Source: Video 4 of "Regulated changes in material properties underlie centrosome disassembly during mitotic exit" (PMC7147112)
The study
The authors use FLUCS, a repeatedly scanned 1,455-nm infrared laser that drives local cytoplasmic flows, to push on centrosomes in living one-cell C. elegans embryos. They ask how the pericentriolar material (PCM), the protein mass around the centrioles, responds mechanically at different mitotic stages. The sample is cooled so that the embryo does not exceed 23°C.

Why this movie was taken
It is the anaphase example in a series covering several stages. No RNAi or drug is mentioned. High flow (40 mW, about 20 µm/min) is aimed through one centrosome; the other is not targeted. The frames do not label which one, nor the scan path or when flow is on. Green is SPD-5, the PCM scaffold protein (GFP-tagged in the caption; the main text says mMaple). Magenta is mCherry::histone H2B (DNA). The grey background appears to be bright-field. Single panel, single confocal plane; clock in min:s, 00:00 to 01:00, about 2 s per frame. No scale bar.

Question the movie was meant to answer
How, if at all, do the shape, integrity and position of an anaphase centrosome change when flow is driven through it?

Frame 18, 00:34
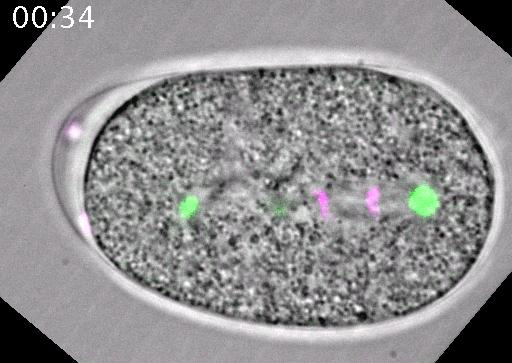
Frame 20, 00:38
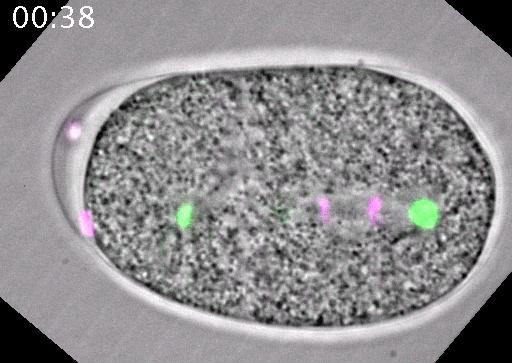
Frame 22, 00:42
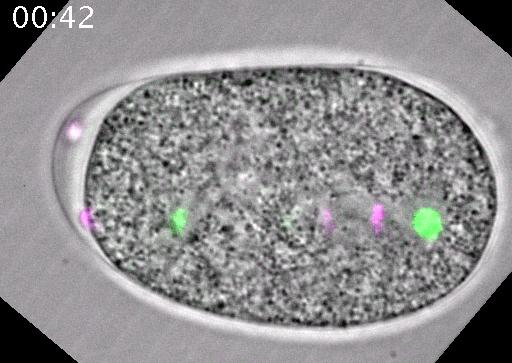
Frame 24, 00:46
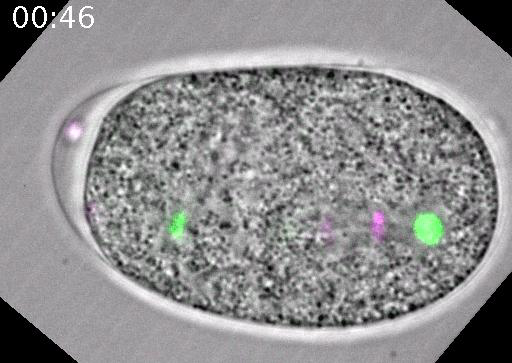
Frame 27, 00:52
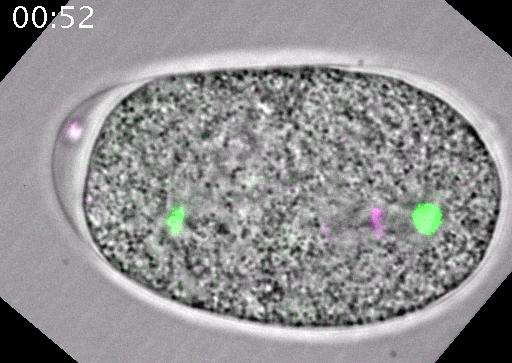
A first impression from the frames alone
The detached anterior fragment swings in the same direction as the posterior pole and reverses at about the same time. Seen: after the break both bodies move across the long axis to the same side from about 00:30-00:34, both turn near 00:46, and both return by 01:00; the fragment covers somewhat more than half the posterior pole's distance. Established: in intact rocking spindles the two poles mostly swing to opposite sides because the spindle is a connected lever. Here that link is broken, yet the two are synchronous and in phase. Inference: coupling could be hydrodynamic (the moving pole driving alternating circulation cells along the embryo), through overlapping asters, through cell rotation, or through a shared cortical rhythm. Granules between them move the opposite way, so one uniform bulk flow does not explain it. My notes treated the fragment's drift interval by interval and missed the shared reversal.

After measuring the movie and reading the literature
Torn centrosome piece swings with the opposite pole
In one worm embryo, after laser-driven flow tore the front centrosome, its outer piece and the intact rear centrosome swung sideways together once and turned back at the same moment, but this was a single swing, the turn coincided with the laser going off, and what linked the two was not tested.

What could not be tested comes first. The movie holds one embryo, one shared reversal and no microtubule marker. No other movie of the paper follows a fractured anaphase centrosome through a whole swing. So the sight is confirmed, the cause is not.

Seen: after the flow tore the anterior centrosome, its outer piece and the intact posterior pole moved to the same side, turned at frame 24 (00:46) and came back, 19 and 17 px for the piece, 32 and 36 for the pole. Step velocities correlate at 0.92 without lag, with the same sign in 15 of 16 steps. The outline is almost static.

The match is narrow. The pole also turned at about 28 s and the piece did not: 1 of 2 reversals shared. Over frames 10-16 only 3 of 6 steps agree. The significance (surrogate p about 0.016) rests on a window picked afterwards.

A second event falls at the same time. Upward flow on the laser line fades and flips between frames 22 and 25, and Fig. 1F marks this embryo OFF by movie 00:50. Laser-off at about 00:44-00:46 is inferred, and it confounds the shared turn. The opposed granules on the downstroke lie mainly on that line.

Does the pole carry the piece? On the way out, granules beside the piece moved only 4.4 px against its 18.5, so it was not simply carried. On the way back they moved 12.8 of 17 px, which weakens my first argument: carriage is possible there. The pole's own neighbours behave similarly on the return, so the ratio does not identify the driver. A two-dimensional Stokes model gives the pole's flow at the piece the wrong sign; that disfavours drag but omits the microtubule mesh. A stiff link fits the outward stroke, when the DNA moves too, but not the return, when the faint anterior DNA stays behind. A polar body sliding one way through focus points to surface rotation, which cannot explain a reversal.

My reading, at about even odds, is coincidence of two separately driven asters, one rocking at its usual rhythm, the other displaced during the flow and returning after it stopped. A link, a shared cortical cue or flow remain open. Video 6 has anti-phase intact poles and three post-fracture frames with slight opposite motion. The paper shows this embryo (Fig. 1F) but I found no analysis of the swing; its other anaphase fractures (Figs 1E, 6A, S4A) are crops of one centrosome. Whole-embryo tracks of several fractures, with the laser stopped at different times, would decide.

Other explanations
1) Drag by the posterior pole's flow (about 10%). For: counter-rotating cells along the embryo and, on the return, granules round the fragment move with it. Against: a 2D Stokes model in an ellipse gives flow at the fragment opposite to the pole, -0.05 to -0.39 of its speed for driver widths 12-60 px, versus observed +0.49. The model is Newtonian, two-dimensional and has no microtubule mesh; it disfavours, it does not exclude.
2) Microtubule link or overlapping asters (about 20%). For: downstroke, frames 16-24, pole +32, posterior DNA +27, anterior DNA +31, fragment +19. Against: on the return pole -36, posterior DNA -15, fragment -17, but anterior DNA between them stays (227.3 -> 226.9), although faint and out of focus. No tubulin marker, so untested.
3) Shared cortical rhythm (about 10%). Against: missed turn at 28 s; intact poles are anti-phase in V6 and on opposite sides in several Fig. S1E heat-control panels. Not excluded.
4) Whole-cell roll (about 5%). For: a polar body crosses the focal plane and moves from y 222 to 192 in frames 20-31, so surface rotation is likely and adds out-of-plane motion. Against: one-way, while both bodies reverse; middle granules go the other way.
5) Drift, tracking or splice artefact (under 5%): static outline, no duplicated frames.

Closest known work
Nearest opened: PMC7147112 (source; passages and figures). Same embryo, same fracture; what is left as new is only the timing of one shared swing.
PMC6803361 (opened, passages): rotational cortical flow before furrowing in compressed one-cell embryos; relates to the polar-body drift, not the fragment swing.
PMC4966953 (opened, passages): hydrodynamic coupling in C. elegans streaming driven by cortical stress; similar physics, no spindle fragments.
PMC13340844 (opened, keyword search): no passage on pole phase found.
PMC5829501 (abstract only): PP2A and cortical pulling disassemble PCM; same force source, no phase result.
PMC11297845 (abstract only): spindle oscillation model with cortical force generators; no fractured centrosome.
PMC10471763, PMC13250338 (abstracts only): FLUCS methods.
Nine searches found no paper on phase between a PCM fragment and the other pole; open PMC titles and abstracts only.

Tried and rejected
Stage drift. Eggshell-mark tracker failed with jumping matches; not used. Full advection of the fragment by nearby granules: fails on the downstroke (4.4 of 18.5 px), not excluded on the return (12.8 of 17). Passive laser return flow alone: too weak in the model. Rigid rod through the DNA: fails on the return. Pre-laser phase in V4: few small steps (r=-0.66) but net motion of both poles downward, so not used. V5 and V2 as repeats: not comparable.

